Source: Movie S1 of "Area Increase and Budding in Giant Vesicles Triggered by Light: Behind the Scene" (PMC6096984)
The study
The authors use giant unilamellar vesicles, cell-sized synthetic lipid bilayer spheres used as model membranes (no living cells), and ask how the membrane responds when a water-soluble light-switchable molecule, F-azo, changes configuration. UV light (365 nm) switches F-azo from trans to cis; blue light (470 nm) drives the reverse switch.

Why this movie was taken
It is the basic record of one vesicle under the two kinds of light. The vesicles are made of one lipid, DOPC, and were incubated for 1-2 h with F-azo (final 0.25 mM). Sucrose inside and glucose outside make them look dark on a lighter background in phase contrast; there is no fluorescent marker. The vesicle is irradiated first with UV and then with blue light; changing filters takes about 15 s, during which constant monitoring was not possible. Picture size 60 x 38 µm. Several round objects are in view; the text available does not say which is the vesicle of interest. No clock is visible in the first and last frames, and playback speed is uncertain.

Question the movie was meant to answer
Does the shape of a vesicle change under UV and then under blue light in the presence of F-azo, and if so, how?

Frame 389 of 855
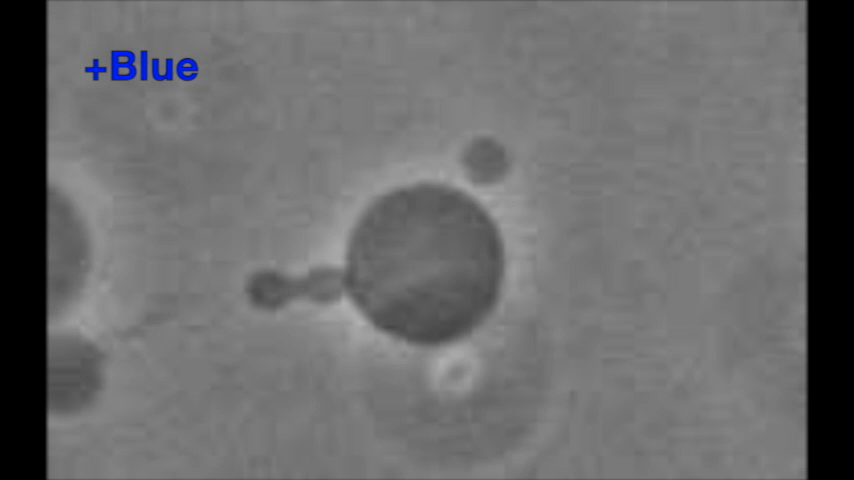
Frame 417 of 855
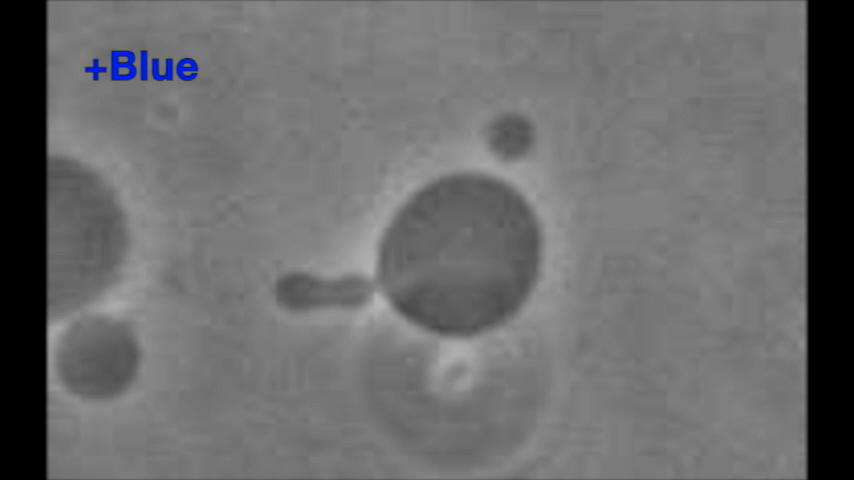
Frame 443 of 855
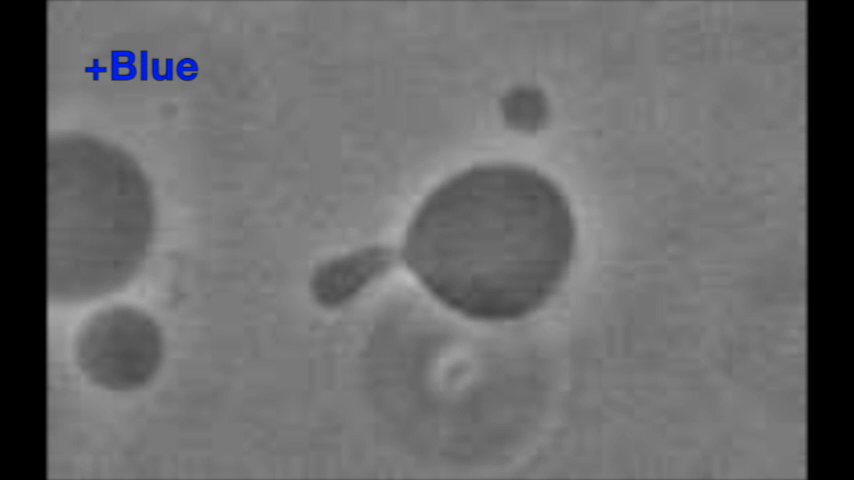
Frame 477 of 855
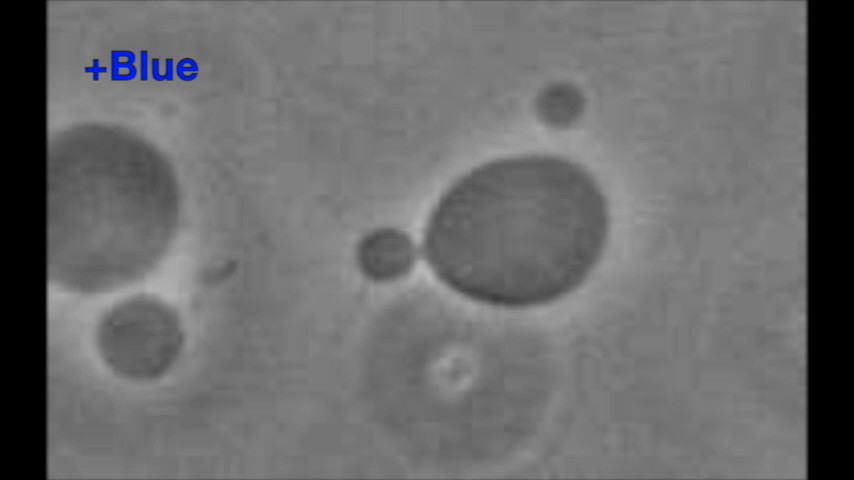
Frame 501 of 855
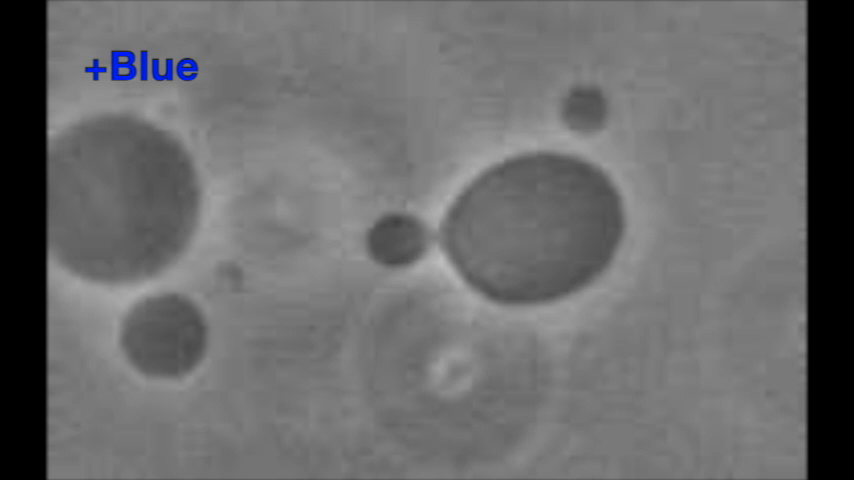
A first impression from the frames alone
The two necks open one after the other, in the order expected if outward preferred curvature is slowly falling. Seen: the bead-bud constriction thickens and disappears first (389-443). The body-projection neck stays tight through 501 and becomes a resolved opening only at about 521-559. Known: a closed outward neck between two spheres is stable only while preferred curvature is at least the mean of their curvatures. Rough sizes from the frames give about 0.6 per µm for the bead-bud neck (two spheres about 3-3.5 µm across) and about 0.3 per µm for the body-bud neck (about 12 and 4 µm). A falling preferred curvature should therefore open the small-small neck first and the body neck last, as seen. Inference: each opening is a time mark for membrane curvature, so one vesicle acts as a crude curvature gauge during F-azo back-switching. The notes apply the threshold only to the last neck.

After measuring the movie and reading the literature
Vesicle's two necks open in sequence under blue light
In the one vesicle filmed, a small bead fuses with its bud under blue light well before the neck joining them to the vesicle body widens; theory predicts this order if the membrane's outward curvature preference is fading, but a single blurry example cannot prove that cause.

Under UV this vesicle throws out a bud; under blue light it takes the bud back. The published stills jump from a bud on a thin link to an open pear. The movie shows an extra stage: a small bead grows between body and bud, making two constrictions.

In this one vesicle, one cycle (1 of 1), the first reader's order is right. Measured in the same way, the bead-bud waist stays at the blur floor (1.1-1.5 µm apparent) through frame 377, then widens from 1.6 (389) through 2.1 (417) to 2.5 µm (441), where it vanishes. The body neck stays at its floor through 501, then goes from 1.6 (505) through 1.9 (517) and 2.4 (537) to 3.4 µm (559). The lag is about 116 frames, roughly 25 s. No cut lies between.

The cause is untested, and several things count against the simple reading. A waist below about 1.3-1.5 µm cannot be resolved, so neither neck is known to have been closed. The bud shrinks from 2.0 to 1.6 µm in radius while the bead grows from about 0.5-0.8 to 1.1 before the waist is visible, and the merged bud seems to swell before the body neck is seen to open. Theory allows a uniform multisphere two radii; here there are three, so the chain is relaxing, and may simply be equalising and merging. The bead-bud value of 0.73 per µm exceeds all ten of the paper's budding values, and it is not monotonic over time.

In favour: a closed outward neck is stable only while preferred curvature is at least the mean of the two adjoining curvatures. Radii give 0.63-0.86 per µm for the bead-bud neck at 389. Fitting the egg-shaped body's pole gives 0.34-0.42 for the body neck at 505-513, close to the paper's mean of 1/2.8. The ranges do not overlap. If both necks were closed, preferred curvature must have fallen by about half; area loss alone would not do.

The source paper applies the rule to a single body-bud neck and shows no bead or order in the figures and supplement pages viewed. The order is already in theory: small-small necks are least stable (PMC10784401). Neck geometry as a curvature gauge is published too (PMC7021675). What remains new is one filmed instance.

So: a real, unremarked sequence in one vesicle, consistent with known theory. Dye imaging of several multi-bead vesicles, with neck closure and cis fraction measured, would decide the cause.

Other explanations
A. Non-equilibrium equalisation and merging of two unequal small compartments while membrane area shrinks. For: bud 2.0 to 1.6 and bead 0.5-0.8 to about 1.1 µm converge before the waist opens; three radii are not an equilibrium multisphere; UV area increase reported, so area loss on reversal is expected. Against: does not by itself set when the body neck opens. Compatible with falling m. About 35%.
B. Area loss at constant m. For: area must change. Against: under the neck rule, m of about 0.7 would keep the second neck closed at 0.34-0.42. Only valid if the first neck was closed, which blur cannot show. About 10%.
C. Defocus or overlap hides an already open bead-bud neck. For: early chain tilts and overlaps the halo. Against: waist widens over about 50 frames while the body neck stays at floor in the same images from 405. Could explain apparent closure, not the order. About 5%.
D. Editing or compression: no jump in the interval. Rejected.

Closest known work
PMC10784401 (opened), nearest: multisphere theory. Same: closed neck needs m at least M_ne; Eqs. 90-91 rank small-small above large-small above large-large necks, so the small-small neck is least stable. This is the finding's prediction. Differs: theory, no observed opening sequence.
PMC7021675 (opened): closed-neck geometry used to estimate spontaneous curvature with GFP on giant vesicles. Same gauge idea; many dumbbells at set protein levels, not one vesicle in time.
PMC6096984 (source, opened): same rule, body-bud neck only.
PMC10625111 (passages opened): azo-PC budding and bud reabsorption; no neck sequence in passages read.
PMC12566062 (abstract only): spherical solutions limited to two radii. PMC11187966 (abstract only): photoswitchable membrane area.
Left as new: one filmed instance, in one vesicle, of the predicted order.

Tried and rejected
Automatic spine tracking crashed or mis-tracked; widths use hand-placed axes with automatic measurement. Fixed-threshold width gives zero at the body neck inside the halo, so half-depth width was used for both necks. Revolved chain volume (about 27 to 45 µm3, f389-501) is not relied on: the cut point varies. Pole fits at f417 and part of f501 had rms 0.5-1.1 µm and were rejected. Body segmentation fails after about f600. UV phase as a mirror test: too defocused, with the 15 s gap. Onset at 365 for the first neck: withdrawn as within the floor.

